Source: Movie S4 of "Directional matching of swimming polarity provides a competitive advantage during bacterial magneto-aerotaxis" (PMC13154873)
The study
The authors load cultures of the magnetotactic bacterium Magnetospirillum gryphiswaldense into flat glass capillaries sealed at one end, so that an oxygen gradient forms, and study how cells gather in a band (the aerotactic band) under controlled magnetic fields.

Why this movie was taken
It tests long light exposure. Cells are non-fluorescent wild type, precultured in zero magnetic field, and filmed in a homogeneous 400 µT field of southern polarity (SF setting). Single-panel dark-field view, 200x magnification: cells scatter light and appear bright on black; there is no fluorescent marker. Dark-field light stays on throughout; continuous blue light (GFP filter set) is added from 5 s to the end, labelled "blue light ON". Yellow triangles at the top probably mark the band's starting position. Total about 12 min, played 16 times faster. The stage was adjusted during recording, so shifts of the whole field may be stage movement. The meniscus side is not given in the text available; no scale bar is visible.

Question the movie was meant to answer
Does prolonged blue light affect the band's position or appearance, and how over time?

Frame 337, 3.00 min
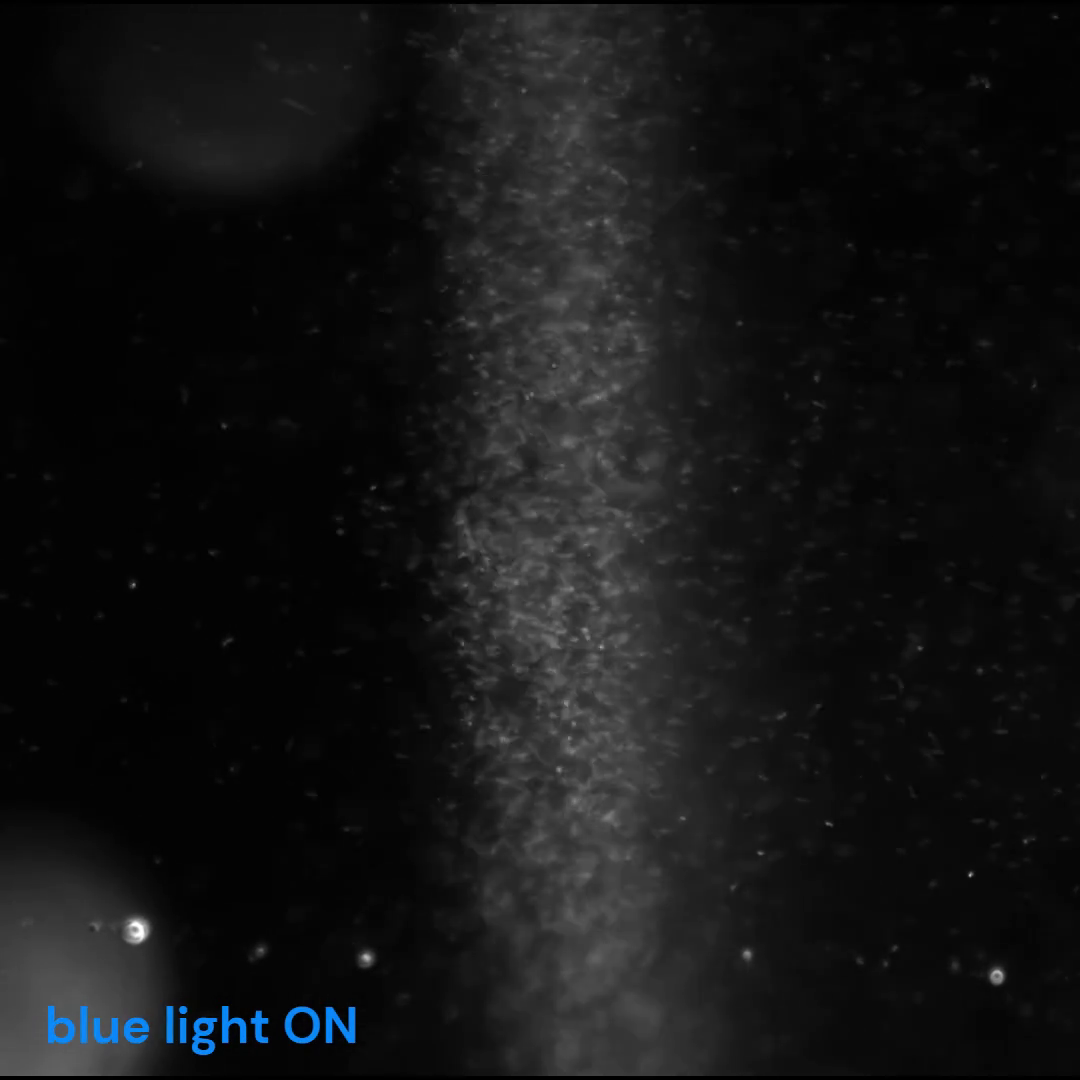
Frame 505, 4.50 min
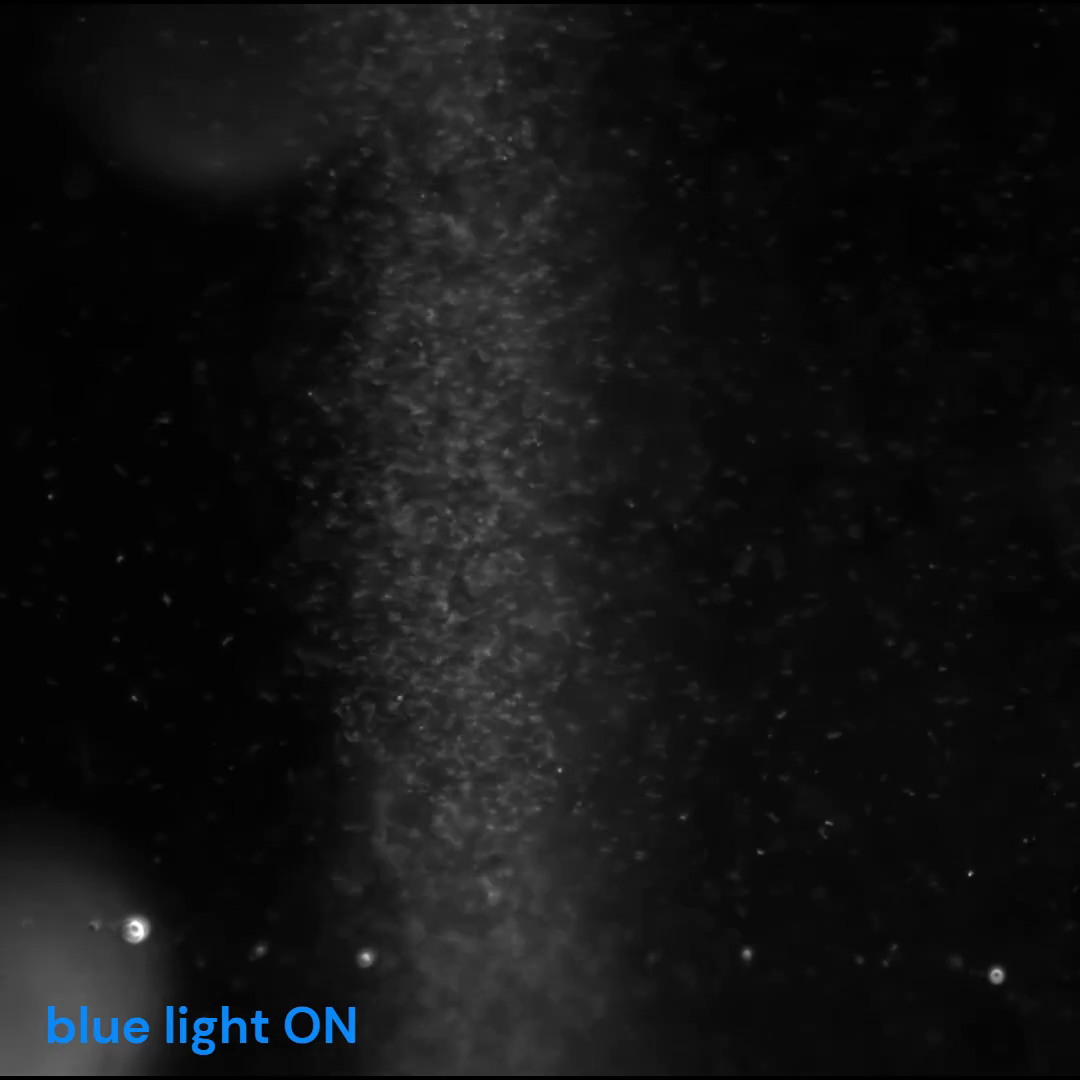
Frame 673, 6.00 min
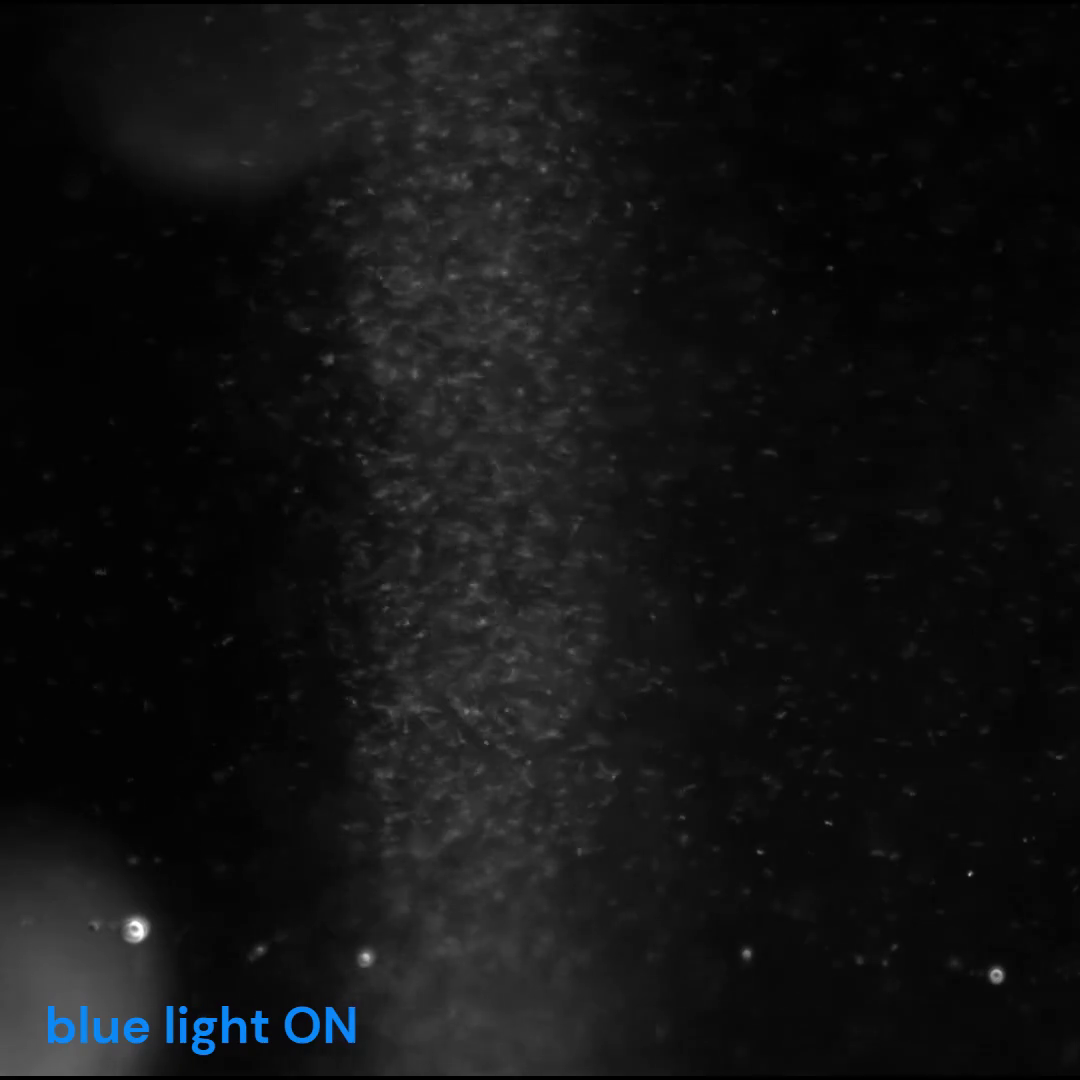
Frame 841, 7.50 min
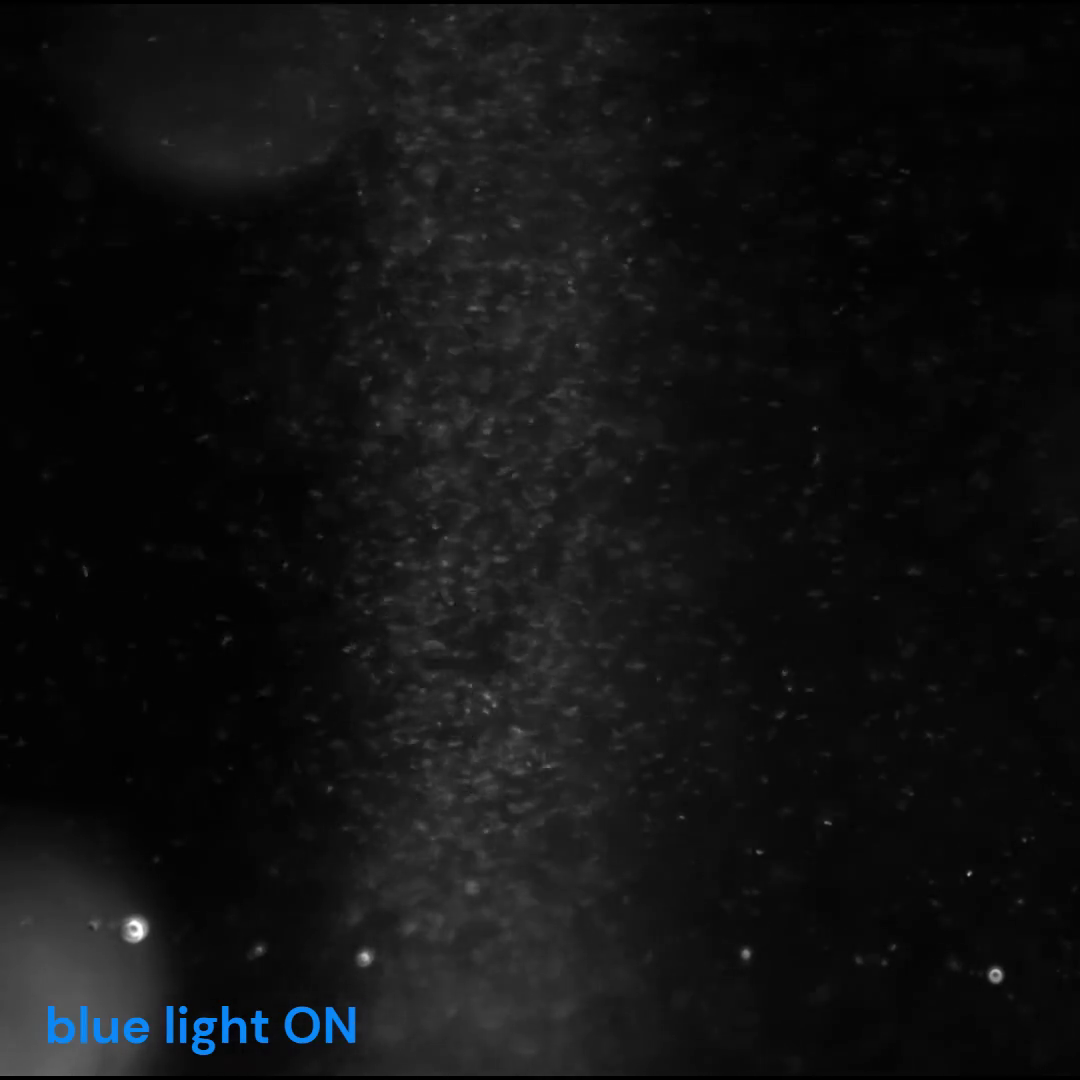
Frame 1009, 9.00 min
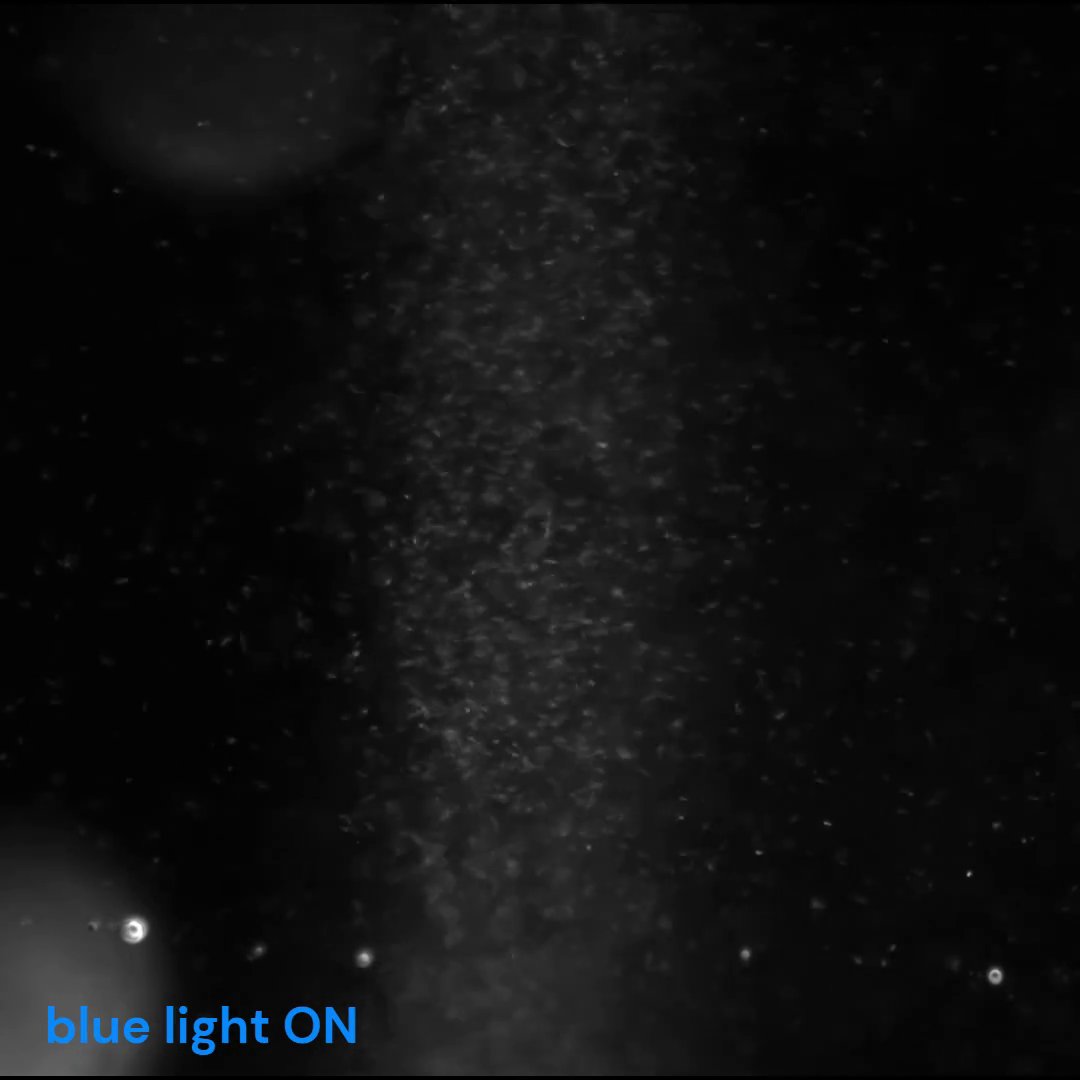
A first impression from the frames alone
The band starts thinning before it turns back, so the second phase may be caused by loss of oxygen uptake. Seen: the crest had dimmed by about a fifth and broadened by 4.5 min, while the band was still advancing. The farthest point comes near 5 min, followed by a slow, nearly steady return to 12 min. Stuck particles stay bright, so lamp fading does not explain the dimming. During 5-6 min the trailing edge moves back while the leading edge holds, so the two boundaries are not displaced equally. Inference: thinning or light-damaged cells consume less oxygen, the preferred contour moves away from the probable meniscus and the gradient flattens. The temporal order fits this but does not prove it. Adaptation of the oxygen preference would not by itself explain why total scattered light falls.

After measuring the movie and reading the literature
Blue-lit bacterial band thins, stops, then drifts back
In the one movie of 12 minutes of blue light, a band of oxygen-seeking bacteria moved toward air, stopped near 5 minutes already dimmer and wider, then drifted back about 0.04 mm as it lost about half its light, but whether lost oxygen uptake caused the return is untested.

First, what is missing. This is one movie of one band (1 of 1). There is no 12-minute unlit control, oxygen measurement, cell-speed record or map of the blue light. The cause proposed by the first reader cannot be tested here.

What is seen. When blue light comes on, the band of Magnetospirillum swims toward the air, which is on the left. Tracked against stuck particles, it advances about 465 µm, turns at 5.09 min (5.01-5.25) and returns about 42 µm by 12 min. The trailing edge turns first (4.79 min), the leading edge last (5.38 min), as expected of a band that widens while it stalls. The crest is down 20% by 4.1 min, before the turn; total light is down 10% by 3.6 min but 20% only at 5.0 min, about at the turn. Over the same stretch of screen (4.25-5.0 min) the drop is just 9% and 4%. By 12 min total light has halved, with light per cell down only about 16%, so the band mainly loses cells. No large share has stopped swimming, and none pile up beside the band.

What this does not show. Thinning before turning is weak evidence. In movie S2 the band lost about a third of its light while moving toward air, then regained most of it after light-off; in S3 the band moved away from air after green light-off without thinning. In an oxygen diffusion model with the advance matched, a full proportional loss of uptake would drive the band back 331 µm from 3.7 min, which is wrong; a quarter of that loss gives 46 µm, and 20% adaptation of the oxygen preference gives 60 µm. Position cannot choose between them. Widening and cell loss lean slightly toward weakened cells.

There is also a confound. Velocity rose from 56 to about 90-100 µm/min just after the second stage move, and the band stalled near the field centre, so uneven blue light may shape both stall and return.

What is already known. The paper reports slowing, stabilisation at about 5 min, dissipation and possible harm that prevented further migration, and says elsewhere that band distance depends on cell number and respiration. Models show that lower consumption moves and widens a band, and 450 nm light is a suspected cause of motility loss in this species. What remains is a small measured return that the passages read call stabilisation, with an untested cause.

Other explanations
1. Partial adaptation of a light-shifted oxygen preference, with thinning in parallel (about 30%). For: the authors propose adaptation; my model gives a 60 µm return and a 5.4 min turn for 20% adaptation from 5 min at constant uptake, and 18 µm and 6.9 min for 10%. The 5-min start was imposed, so its turn time is not independent evidence. Against: does not explain loss of cells or continued widening; after blue light-off in S2 the returning band sharpens (width 53 to 39 µm), whereas here it widens.

2. Stage and light-field effect (about 20%). For: velocity rose from 56 to 88-100 µm/min after the second stage move, within a fixed field, and the band stalled and drifted within 235-298 half-px, around the field centre at 270. An uneven blue spot, or cells left outside it, could do this. Against: no stage move during the turn. The light profile is unknown, so this is untested.

3. Dispersal with no shift of the oxygen contour (about 10%). For: spreading explains why the trailing edge turns first. Against: the leading edge also retreats about 30 µm after 5.4 min.

4. Lamp fading, focus, drift or autofluorescence bleaching (<5%). Against: two unsaturated particles stable and position stable; light-on step in unlabelled S1 only about 2 grey levels. For: the saturated particle falls 20%.

5. Ordinary ageing (<5%). Unlit capillaries brighten over 180 min, but no 12-min unlit movie of this sample exists.

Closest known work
Nearest: PMC13154873 (source; opened): same movie; stall at ~5 min, dissipation, possible harm, and the dependence of band position on cell number and respiration. Left as new: a measured return of about 42 µm, its timing, and the edge asymmetry, in one band.
PMC6525433 (opened): Azospirillum model; lower consumption moves the band away and widens it; cell density matters; no light.
PMC4077765 (opened): M. gryphiswaldense capillaries with measured oxygen; consumption rate changes band position and dynamics; no prolonged-light test in the passages read.
PMC6817740 (opened): single M. gryphiswaldense cells slow and stop under intense 450 nm light over tens of minutes; phototoxicity proposed; no band.
PMC12442639 (opened): oxygen thresholds set by CetA2/CetB2; no light passage found.
PMC6056624 (opened): AMB-1 amb0994; no prolonged-light result in passages returned.
Frankel 1997 (MC-1) known only through the source and PMC6817740.

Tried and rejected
Lamp fading and drift: not supported by two stable particles, though a saturated one falls 20%. Flat-field from debris across the stage jump: unusable, most 'spots' were band cells; the few real ones gave ratios of about 0.7-1.2, so intensity is not compared across jumps for timing. Immobilised cells: not found above a few per cent, with a synthetic positive control; cells outside focus would be missed. Cells piling up beside the band: not found (right-side spots 73 to 44; left 16 to 29 then 16), so the lost cells' destination is unknown. Autofluorescence bleaching: step too small. First oxygen model overshot the advance (-660 to -770 µm) and gave 253 µm return for full uptake loss; rerun with the advance matched. It is one-dimensional with an assumed 3 mm meniscus distance, so order of magnitude only. The paper's light passages were opened in a check, before measuring, so the reading was not blind.

